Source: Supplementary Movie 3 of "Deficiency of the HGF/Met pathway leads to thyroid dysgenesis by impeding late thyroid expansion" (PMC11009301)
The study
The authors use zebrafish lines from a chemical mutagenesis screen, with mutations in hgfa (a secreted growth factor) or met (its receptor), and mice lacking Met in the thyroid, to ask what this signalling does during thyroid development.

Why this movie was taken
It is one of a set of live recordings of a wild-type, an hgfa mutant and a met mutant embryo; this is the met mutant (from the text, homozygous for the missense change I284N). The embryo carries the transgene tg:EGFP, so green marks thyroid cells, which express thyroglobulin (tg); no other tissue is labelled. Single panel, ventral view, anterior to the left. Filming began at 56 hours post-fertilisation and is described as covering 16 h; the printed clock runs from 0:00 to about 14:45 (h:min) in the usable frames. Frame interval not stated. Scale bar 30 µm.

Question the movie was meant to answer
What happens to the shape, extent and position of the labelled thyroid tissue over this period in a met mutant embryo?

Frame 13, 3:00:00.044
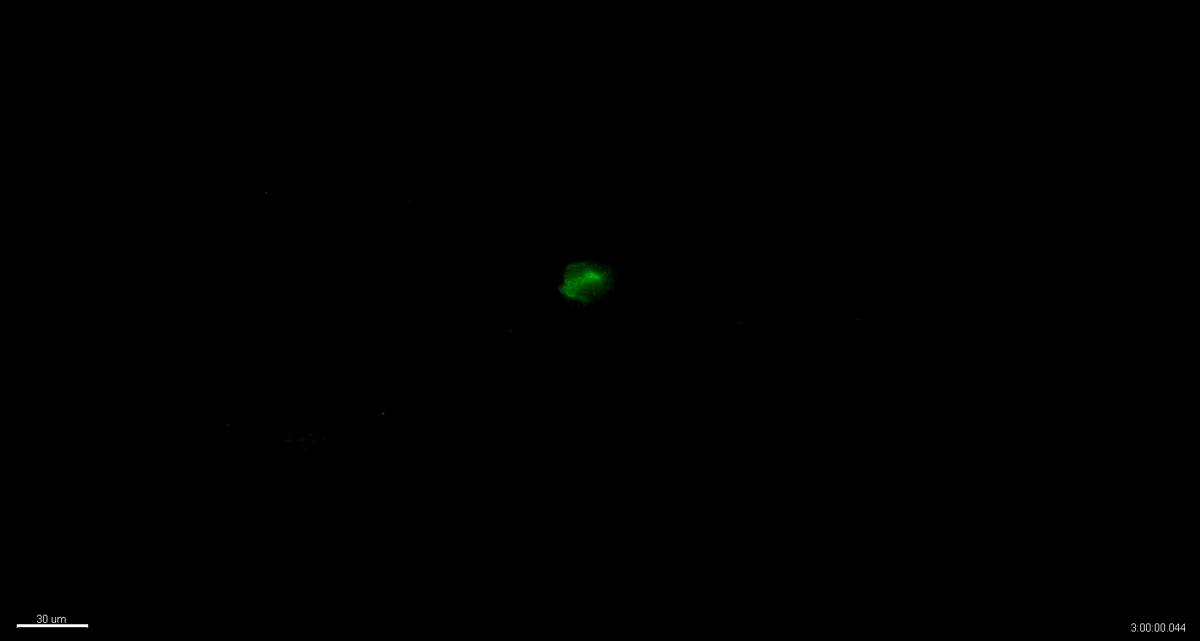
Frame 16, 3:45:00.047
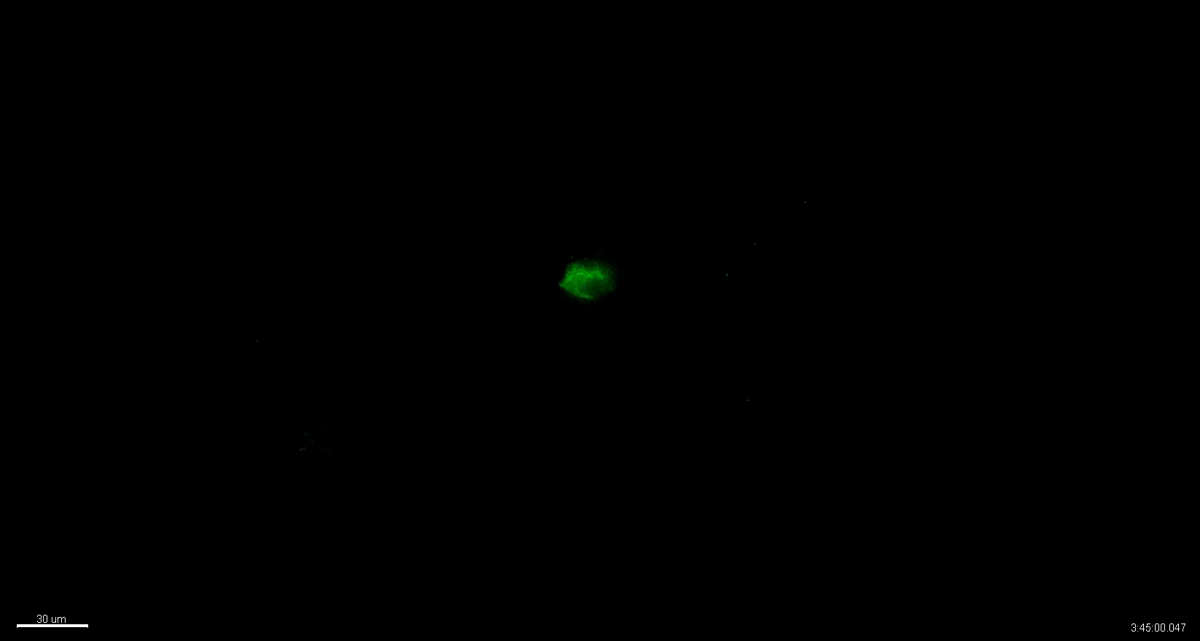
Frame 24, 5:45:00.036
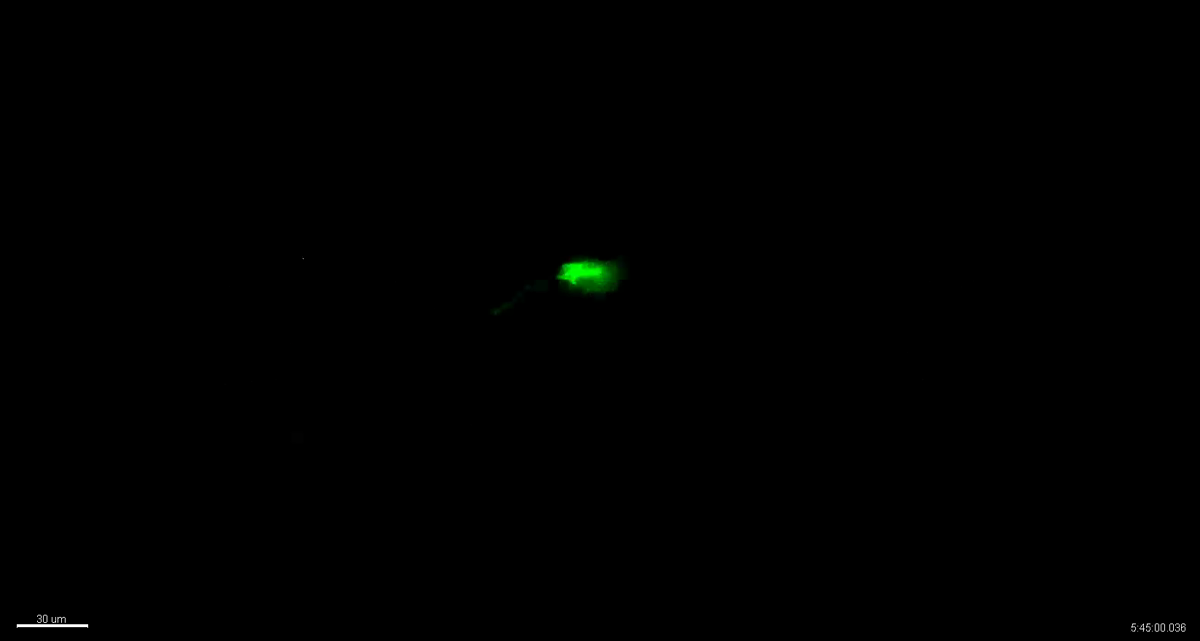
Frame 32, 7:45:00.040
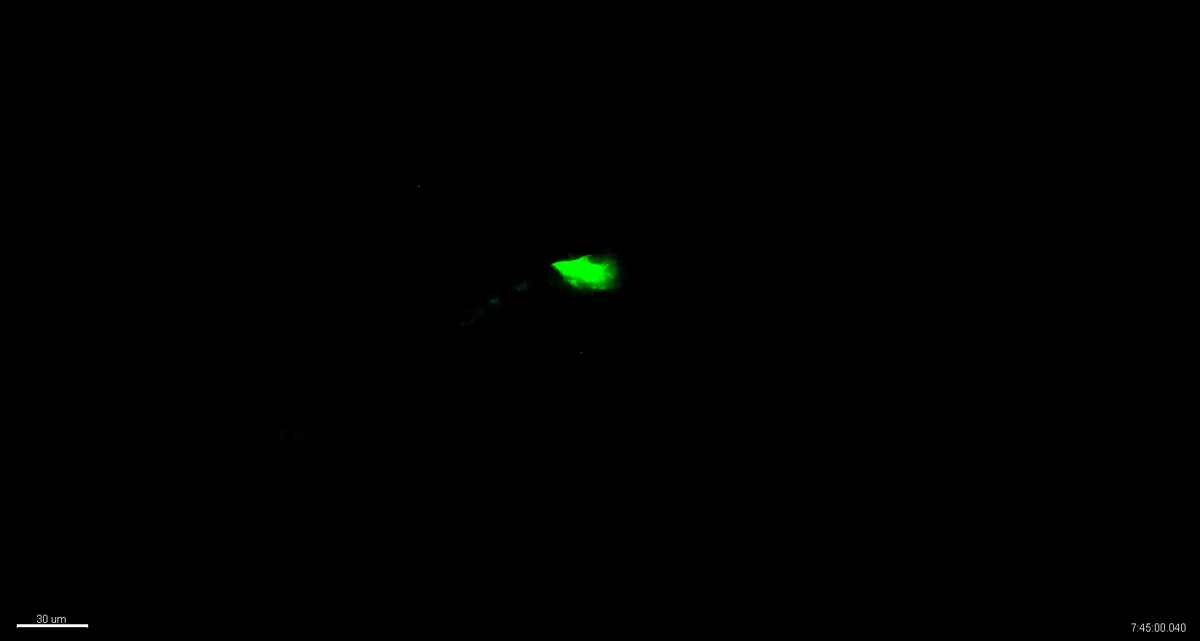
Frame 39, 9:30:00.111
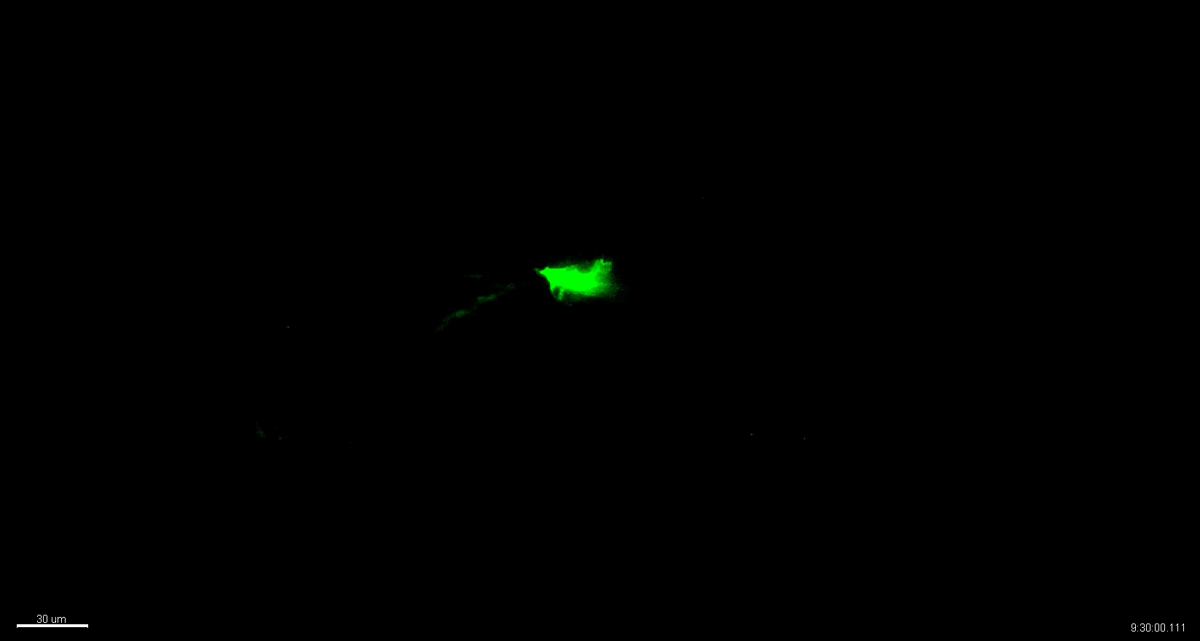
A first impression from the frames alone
The distant patch can serve as a landmark: anterior tissue seems to move forward past a nearly stationary thyroid. Seen: the notes dismiss this patch as fixed background. Across the sheets it reappears at about the same lateral level at 3:00, 3:45, 6:15, 7:30 and 9:15, each time farther anterior, by very roughly 15-20 µm in total. The strand's far end moves anteriorly by a similar amount from 5:45 to 9:15, while the cluster's posterior edge hardly moves. Established: the lower jaw and pharyngeal arches extend forward at about this stage. Inference: two separate faint structures moving together suggests the ventral head is growing or straightening past the thyroid. Thyroid position in the mutant would then have to be judged in a moving tissue frame. The wild-type thyroid's forward-moving anterior end could partly reflect the same carriage.

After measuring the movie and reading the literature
Front head structures shift forward past the thyroid
In one met mutant fish embryo, two faint structures in front of the thyroid move forward about 13-18 µm over some six hours while the thyroid's back edge stays put, but later the thyroid moves forward too, and ordinary jaw growth cannot be told apart from the embryo tilting or drifting.

The claim needs a depth view or brightfield to exclude tilt, a labelled jaw in met and wild-type embryos, and several embryos. None is available. The closest available test, an anterior patch in the hgfa mutant, went against it.

The zebrafish thyroid lies between the heart outflow behind and the growing lower jaw in front, so its movement must be read against something else. The first reader proposed a faint patch far anterior as that reference.

In this one met embryo the patch is real: it recurs in its window and almost never in seven control windows. From frame 16 to 40 it moves forward at 2.6-3.2 µm/h in most frame selections, by 18 µm at best, though the net falls to 9 µm if frame 41, on a second speck, is counted. The thyroid's posterior edge does not move forward in that time, at any of four thresholds. The strand body shifts as far as the patch by frame 40, but it is still over frames 25-33 while the patch moves, so the two do not travel strictly together.

The thyroid is stationary only in this window. From frame 41 thyroid and strand advance together by about 27 µm. By then the patch is gone, so whole-head movement and embryo drift cannot be separated.

Of three other movies, one supports the idea. In a U0126-treated embryo, vessels in front of the thyroid are about 10 µm further forward by frame 10 while the heart stays put; later matches are poor. The hgfa movie is against: its patch is still and the thyroid creeps forward. The wild-type movie has no lasting landmark.

I favour ordinary forward extension of the ventral head, at about even odds, with tilt or drift the main rival. What is seen is relative movement in a projection. The tissue involved, the cause, and any role in wild type are untested. Anterior thyroid edges advance about 134 px in wild type, 115 in met and 12 in hgfa, one embryo each, so raw position is a poor measure of active migration here.

The paper does not discuss this. Its Fig. 4A crops away the surroundings, Supplementary Figs 3 and 5 are single time points, and a reviewer's request for thyroid position relative to vessels was met with static images. The nearest opened paper describes the thyroid migrating toward the head along vessels. What is left is a caution about reference frames. It does not weaken the shape phenotype, since failure to form posterior branches does not depend on drift.

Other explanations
1. Embryo tilting, rolling or sliding in the mount, about 30%. For: all structures move together after frame 41; in hgfa the cluster, not the patch, moves. Pure translation cannot leave the posterior edge fixed over frames 16-40, but tilt with depth parallax could. Not excluded.
2. The cluster moves forward while growth or brightening at the rear keeps the edge still, about 12%. For: thresholded area roughly doubles, 1,260 to 2,510 px, frames 16-40; anterior edge advances 2.1 and centroid 0.55 µm/h. Against: posterior edge alike at four thresholds; patch still outruns the centroid by 2.78 ± 0.16 µm/h.
3. Patch and strand move independently (migrating or extending cells), about 8%. For: strand body still over 25-33 while the patch moves 11.5 px. Against: same total by frame 40.
4. Noise: excluded for the patch as a whole, but individual speck identity changes.
5. 'Wild-type forward motion partly reflects carriage': untested. Anterior edges advance about 134 px in wild type, 115 px in met and 12 px in hgfa, one embryo each.

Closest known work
Nearest: PMC8091578 (opened), zebrafish thyroid and vessels at 48-120 hpf; says the thyroid migrates along the hypobranchial arteries and ventral aorta toward the head, away from the heart. Same: stage, view, thyroid position against vessels. Differs: static stages, thyroid taken as the mover; passages read do not consider front tissue moving past it. PMC3691169 (opened): ventral first-arch cells sweep anteriorly to the future jaw; arch images at 24-32 hpf, no thyroid. PMC5739505 (opened): jaw-muscle time-lapse at 48-72 hpf, no thyroid. PMC10700497 (opened): thyrocyte protrusion and migration; no reference frame in passages read. PMC11009301 (opened): the same movie, shape only. Mouth protrusion at 2-3 dpf is established knowledge, not opened. Left as new: only a measured forward shift of two faint structures past the thyroid's rear edge in one met embryo, and the caution about reference frames.

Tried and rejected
Noise as source of the patch (control windows). Threshold effect on posterior edge. My first-draft claim that strand and patch speed up in concert: dropped, since the strand body is still over frames 25-33 while the patch moves 11.5 px. The full Movie 4 vessel shift: narrowed to frames 1-10, since later matches are poor and the vessel 'apex' has outliers at frames 2, 5, 11. Matching beside the Movie 4 thyroid failed (r 0.28-0.30 at frames 10 and 12), and the arch boxes gave mixed shifts. hgfa patch as moving landmark: still. hgfa tail and upper specks: identity changes, slopes not used. Wild-type anterior speck: too brief. Automatic wild-type cluster edges jump when the network fragments and were replaced. Eight searches found no paper measuring thyroid position against moving jaw tissue.

